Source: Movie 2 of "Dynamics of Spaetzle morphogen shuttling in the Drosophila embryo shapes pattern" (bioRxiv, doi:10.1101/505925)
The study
The authors film living syncytial embryos by light sheet microscopy. They use the nuclear level of the transcription factor Dorsal (Dl) as a readout of Toll receptor signalling, which is triggered by the extracellular ligand Spaetzle, and compare the measurements with computer models.

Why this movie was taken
It is the flattened version of Movie 1, a whole-embryo recording, made so that nuclei can be segmented and measured. One embryo, apparently wild type, carries Dl-GFP under the endogenous Dl promoter (grey; brighter means more Dl-GFP). Each 3D scan was projected onto a 2D map with the ImSAnE tool, as if the embryo surface were a cylinder unrolled. The long axis of the image is probably anterior-posterior and the short axis the circumference (dorso-ventral); which end is anterior is not marked. Shapes are distorted near the poles, probably the left and right edges. The study covers nuclear cycles 12 to 14. Frames are probably 1 min apart; no clock or scale bar is printed.

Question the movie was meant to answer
How is Dl-GFP distributed among nuclei across the embryo surface, and does this change over time?

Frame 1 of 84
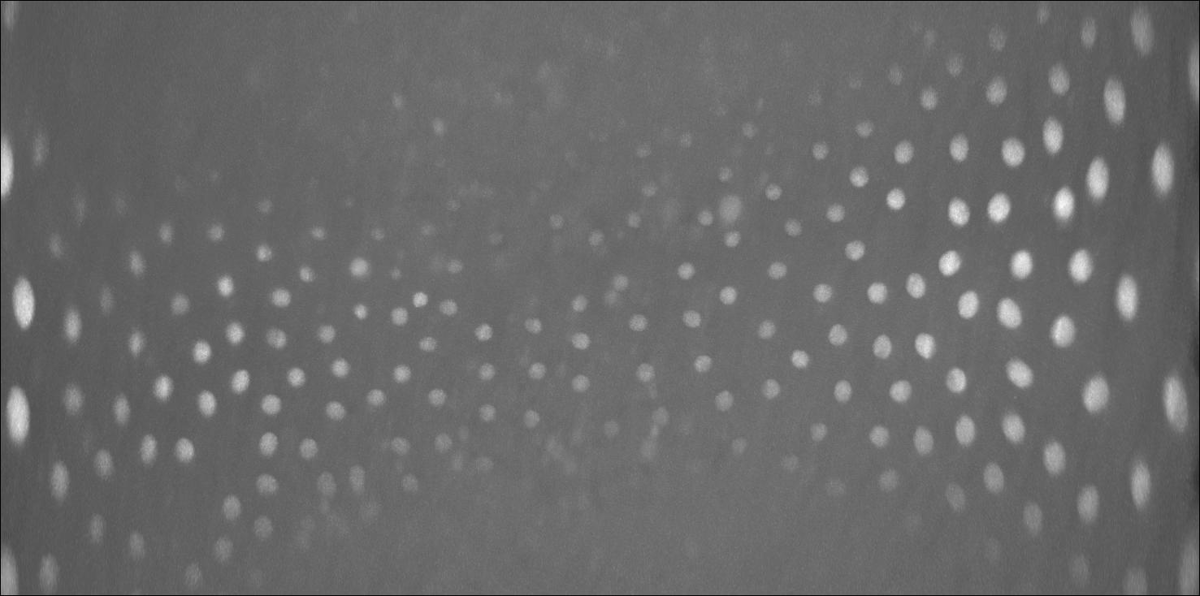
The embryo is still a syncytium: its nuclei share one cytoplasm, and Dorsal (Dl) tells each of them its dorso-ventral position. It is known from other work that proteases in the fluid around the embryo cleave Spaetzle, mainly ventrally, and that active Spaetzle binds Toll in the plasma membrane. Signalling through Tube and Pelle then destroys Cactus, the inhibitor that holds Dl in the cytoplasm, and freed Dl enters nearby nuclei. High nuclear Dl activates mesoderm genes such as *twist* and *snail*, while lower levels set lateral fates and repress dorsal genes. Nuclear Dl-GFP is therefore a live readout of Toll activity, and the movie tests how that pattern arises and whether it changes.

Toll signalling already appears polarised. Nuclei in a broad band along the embryo hold more Dl-GFP than the cytoplasm, so this is probably the ventral side; toward the flanks nuclei can hardly be told from the cytoplasm, as expected where Cactus retains Dl. The two long edges of the map do not match up, so it probably covers only about half the circumference and leaves out the dorsal side. The band is weak and uneven, with dimmer, smaller nuclei at mid-embryo than toward the ends, especially one end. That could mean differing Toll activity, but also nuclei at different cycle phases or partly below the projected layer. The wide spacing suggests an early cycle, probably before cycle 12.

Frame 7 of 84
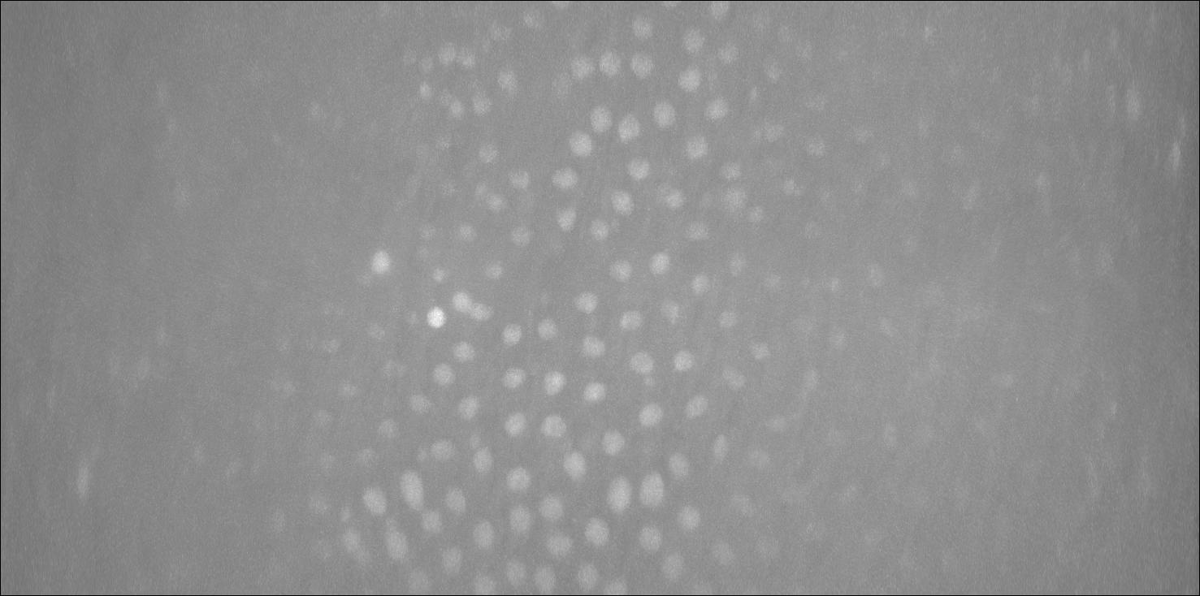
The syncytium is entering mitosis in waves that start at both poles and converge on mid-embryo, emptying nuclei of Dl-GFP as they pass. Polar nuclei fade first, by about frame 3, while mid-embryo nuclei are still enlarging and importing Dl; these peak around frames 4 to 5, then fade too, reaching half their contrast near frame 6. By frame 7 only a weak mid-embryo belt remains. Such waves are known to reflect Cdk1 activation spreading through shared cytoplasm. Probably the nuclear envelopes become leaky, so Dl mixes with the cytoplasm even though Toll may still be signalling. Most of the striking brightening of the cytoplasm is display scaling, which stretches each frame to its brightest spot; the real rise is probably only a modest fraction of it.

The earlier unevenness along the embryo is therefore better explained by cell-cycle phase than by Toll activity. The ventral bias has also nearly vanished: the belt now extends across the whole mapped width, and its midline and flank nuclei hold almost the same Dl. No daughter nuclei are clear yet. Two nuclei stay unusually bright, perhaps because they are late or defective in dividing.

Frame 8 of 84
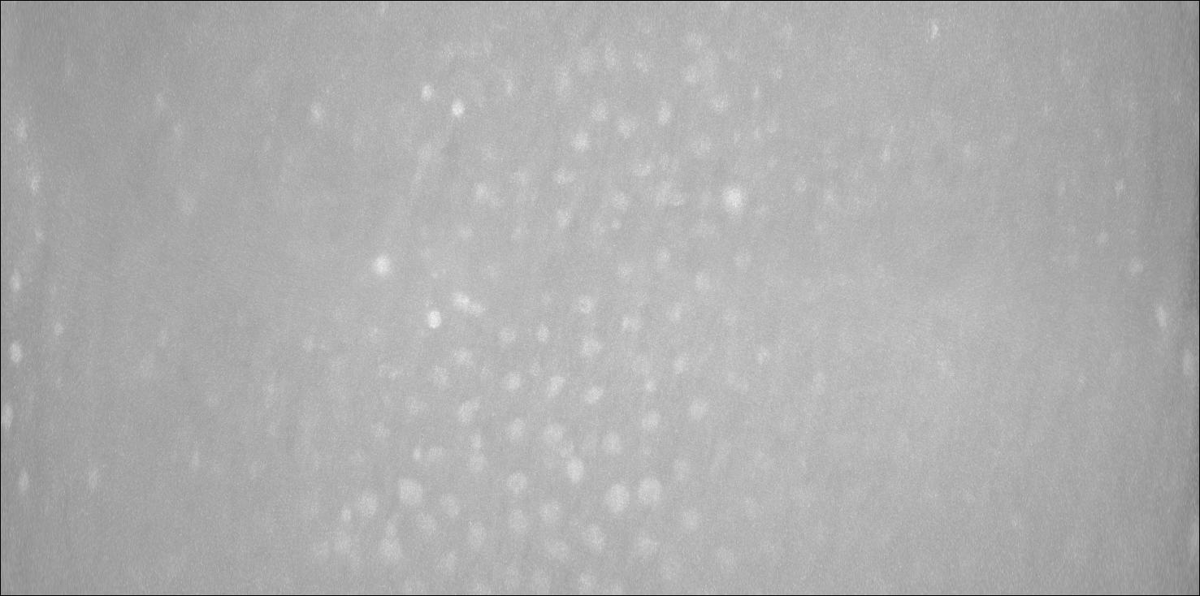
The mitotic wave is now closing over mid-embryo, and the last nuclei there are losing their Dl-GFP. Nearly all those in the belt keep their positions but fade to faint, blurred patches barely above the cytoplasm. They have not split or moved apart, which fits Dl leaking through permeabilised envelopes before chromosomes separate. Loss within a few minutes is too abrupt for a gradual fall in Toll signalling. One sector of the belt still holds larger, brighter nuclei, so exit is not perfectly synchronous around the circumference.

At the poles, where nuclei emptied first, small discrete spots now stand out, most clearly as a row near one end. They may be daughter nuclei beginning to re-import Dl, but their size and the distortion there make this uncertain.

The two unusually bright nuclei persist, and about three others in or near the belt now stand out too. That makes a defect peculiar to the first two less likely; why they retain Dl remains unclear.

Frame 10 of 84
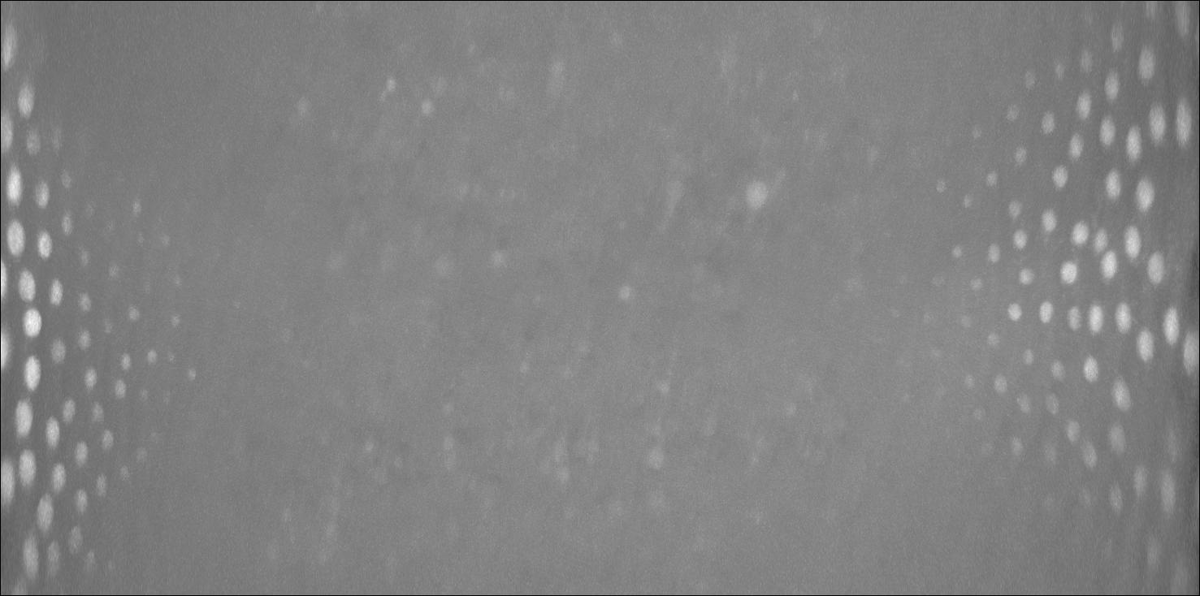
The syncytium is leaving mitosis from the poles inward, and daughter nuclei there are rapidly re-importing Dl-GFP. Faint polar spots become distinct nuclei by frame 9, then enlarge and brighten by frame 10, supporting the earlier guess that they were re-importing Dl. Nuclei closer to mid-embryo are smaller and dimmer, as expected if they re-formed their envelopes later; the middle itself is still almost empty.

From both poles, refilling reaches furthest along one stretch of the circumference, forming wedges. This probably marks the ventral side, where Toll signalling would free Dl from Cactus, and suggests the bias survived mitosis.

Nuclei near the poles and several persistent spots nearer the middle shift slightly outward, away from mid-embryo, perhaps pushed by spindles elongating there in late divisions.

Most of the unusually bright nuclei have now faded, favouring delayed Dl loss over a permanent defect; one large, blurred one remains.

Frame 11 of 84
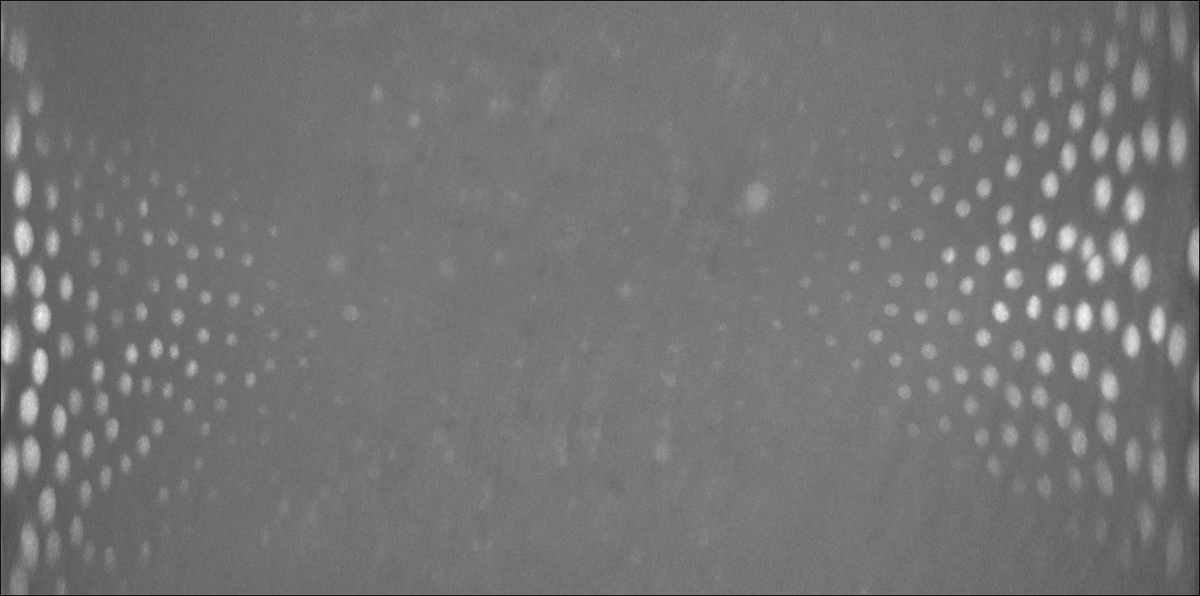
Dl re-import is sweeping from both poles toward mid-embryo as daughter nuclei probably rebuild their envelopes in the order they left mitosis. In one frame each front advances by roughly a tenth of the embryo's length, leaving small, faint nuclei at its edge and larger, brighter ones behind. The cytoplasm around refilled nuclei looks darker, consistent with Dl-GFP being drawn from it.

Near the poles, nuclei along the wedge's midline hold more Dl-GFP than similar-sized nuclei to either side. This supports stronger ventral Toll signalling rather than earlier mitotic exit alone, and indicates that the bias survived division.

Nuclei near both poles now drift back toward mid-embryo, while a few spots nearer the middle still move outward. The earlier outward shift was therefore at least partly reversible; viscoelastic recoil of the cortex or cytoplasmic flow after the mitotic wave could explain this better than spindle elongation alone. The large bright nucleus stays in place but is dimming.

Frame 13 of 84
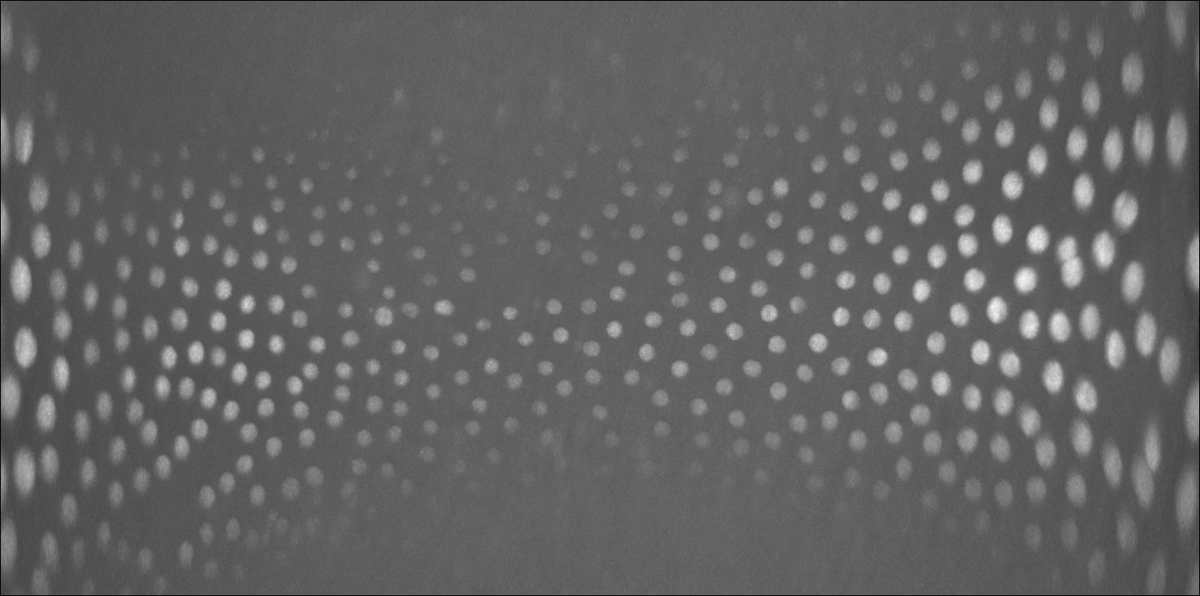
Dl re-import has now reached mid-embryo, joining the two wedges into a continuous, presumably ventral, band of refilled nuclei. The fronts met within about a frame: by frame 12 small, faint nuclei bridged the gap, roughly twice the earlier advance per front. Rather than Dl travelling along the embryo, this is probably local import starting in neighbouring nuclei as each exits mitosis. By frame 13 these nuclei are larger and clearer, though the band remains dimmest and narrowest where refilling began last.

Toward the sides, nuclear Dl-GFP fades until nuclei cannot be distinguished from cytoplasm. Seen along the whole embryo, this supports a Toll signalling gradient that survived division.

Near one pole, midline nuclei keep swelling. They also keep concentrating Dl: relative to the Dl-poor flank cytoplasm they gain about a quarter between frames 11 and 13, which the display hides because these are the brightest nuclei. Import there is still outpacing growth.

Nuclei near both poles continue drifting toward mid-embryo, supporting post-mitotic recoil or flow. The large bright nucleus has faded, favouring delayed Dl loss.

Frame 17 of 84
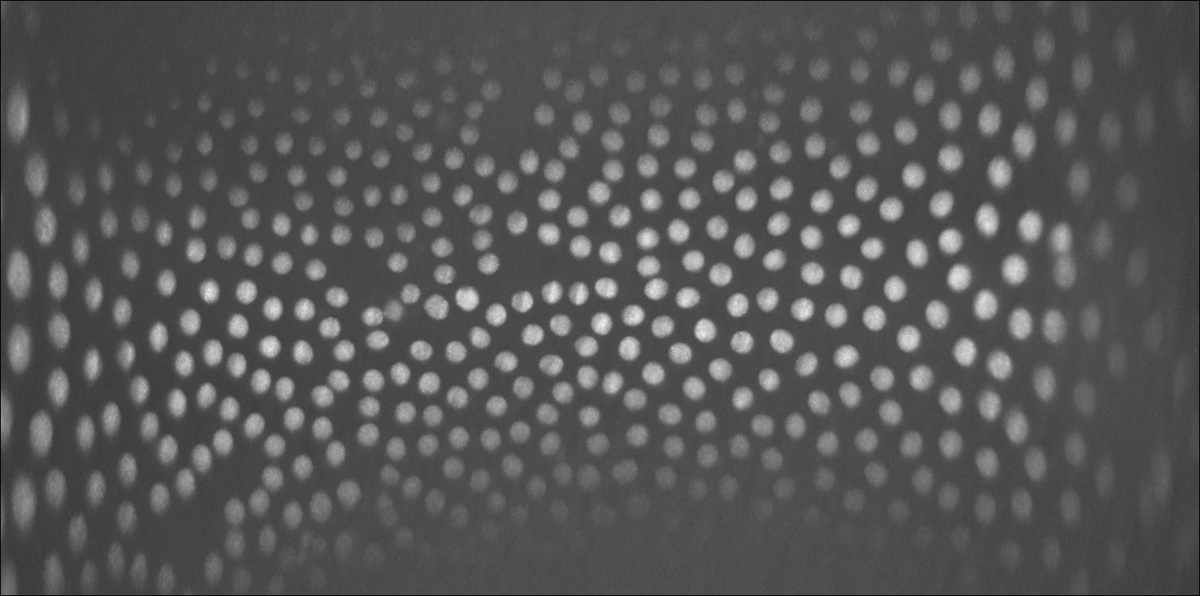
The syncytium has filled its nuclei with Dl in the middle of the embryo just as one pole begins to empty again. Mid-embryo nuclei swell fastest until about frame 15 and keep brightening to frame 17. On a fixed intensity scale, from a companion plot of this embryo's nuclei, their Dl rises by more than half between frames 12 and 15, consistent with continued import through rebuilt envelopes; the apparent darkening of the cytoplasm is mostly display scaling. The ventral band is now nearly even along most of the embryo, so its earlier weak middle mainly reflected late mitotic exit. More nuclei appear on both flanks, still dimmer with distance from the midline: import is raising nuclear Dl while the Toll-dependent gradient persists.

At one pole, the outermost nuclei start dimming around frames 15 to 16. By frame 17 loss has spread abruptly inward, leaving faint, blurred nuclei largely in place, as in the previous division. This is probably the next mitotic wave, with envelopes becoming leaky; falling Toll activity would hardly act so fast. The opposite pole shows no comparable loss yet, so entry is asymmetric. Polar nuclei thus had only about seven frames to accumulate Dl.

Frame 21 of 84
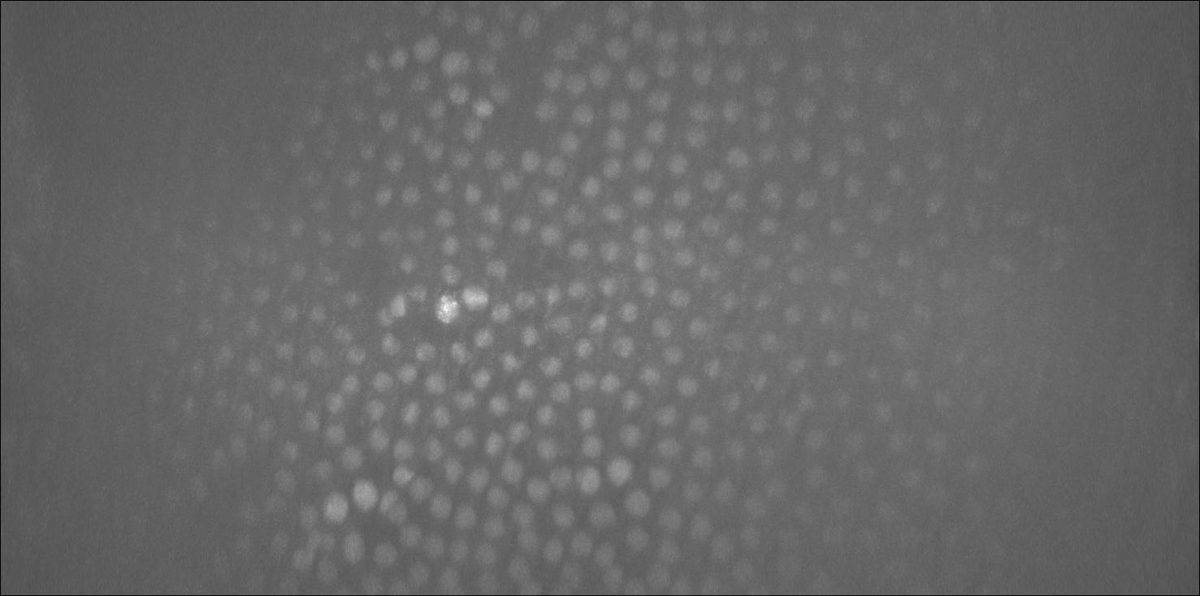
The syncytium is emptying its nuclei of Dl again as mitotic waves from both poles close over mid-embryo. The pole that led in frames 15 to 17 keeps its lead; the other starts fading about a frame later, by frame 18. The last faint belt therefore lies off-centre, toward the late pole. Nuclei fade largely in place without visibly splitting. The midline cytoplasm gains Dl, by perhaps a quarter once display scaling is allowed for, again fitting leaky envelopes. About 14 frames separate the two mid-embryo losses, consistent with cycle 12 if frames are 1 min apart.

In the belt, flank nuclei that were nearly invisible now differ little from midline ones. Dl is probably equilibrating between nucleus and cytoplasm, temporarily hiding the Toll gradient; organelle exclusion from nuclear regions could explain their slight excess.

A few nuclei stay bright, several as adjacent pairs. The midline pair, beside gaps in the nuclear array, could be sisters of a delayed parent, but their lineage is unclear.

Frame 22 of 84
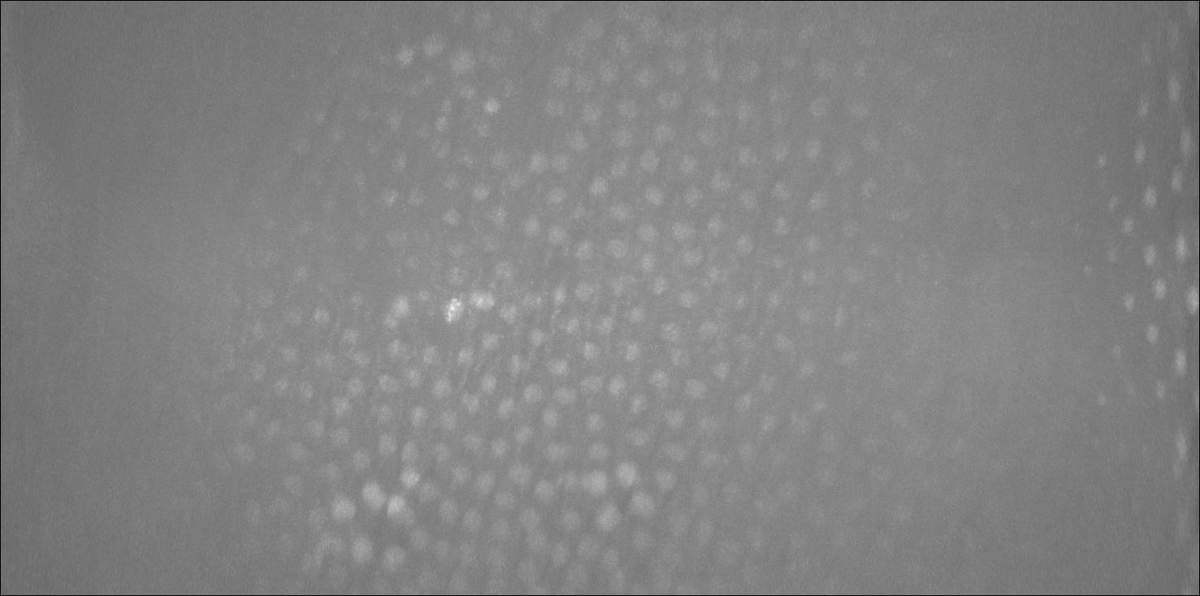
The pole that led this mitotic wave is already refilling its nuclei with Dl while mid-embryo is still emptying. Small, distinct nuclei appear there within one frame, brightest nearest the pole and fainter inward, about five frames after that pole lost its nuclear signal; the late pole shows none yet. Import and loss at the same moment in one shared cytoplasm again point to local cell-cycle state, with envelopes probably rebuilt first where mitosis began.

The refilled nuclei cluster around the presumed ventral side and are missing on the flanks, so the Toll-dependent bias reappears as soon as import resumes, even though it was hidden in the belt.

Belt nuclei fade further toward the level of the cytoplasm, whose own brightening in this frame is mainly display scaling, and shift slightly together toward the leading pole, probably carried by cortical or cytoplasmic flow. Flank nuclei in one sector stay larger and brighter, suggesting late exit. The brightest midline nucleus becomes smaller and more granular, perhaps as chromatin condenses, but does not split.

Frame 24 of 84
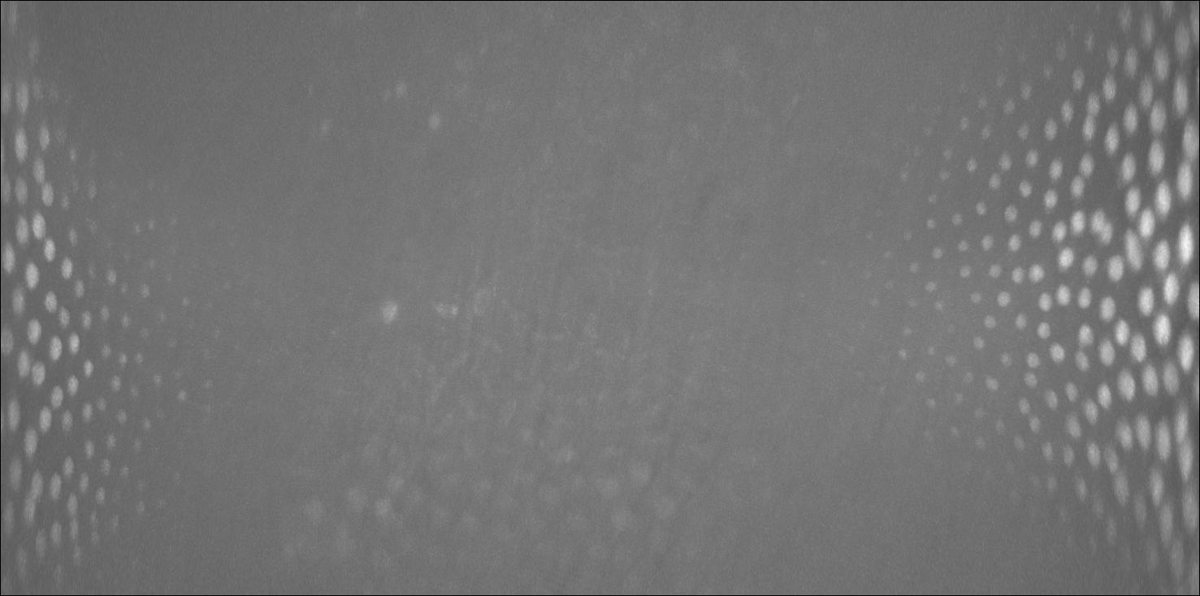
The syncytium is carrying its staggered mitotic timing through exit: the late pole begins re-importing Dl at frame 23, one frame behind the leader. Each pole refills about five frames after losing its nuclear signal, so the lag at exit probably comes from later entry rather than a longer mitosis. Behind the leading front, which advances about a tenth of the embryo's length per frame, nuclei swell and brighten while their cytoplasm darkens. Import remains strongest along the presumed ventral midline at both poles, supporting continued Toll signalling.

Mid-embryo is now almost empty. The late flank sector is fading too. The granular midline nucleus has become a faint doublet, its two halves separating across the long axis of the compact body it formed, so it is probably in a late anaphase rather than merely leaking Dl. One neighbour still stands out as a single bright body.

Nuclei near the leading pole shift outward, then reverse slightly by frame 24, while those near the front still move outward. The same sequence occurred after the previous division, so this movement probably follows local mitotic exit, through spindle pushing and then cortical recoil or flow. In other fly embryos, nuclei make such collective shifts along the long axis shortly after metaphase and anaphase onset (PMC3813724).

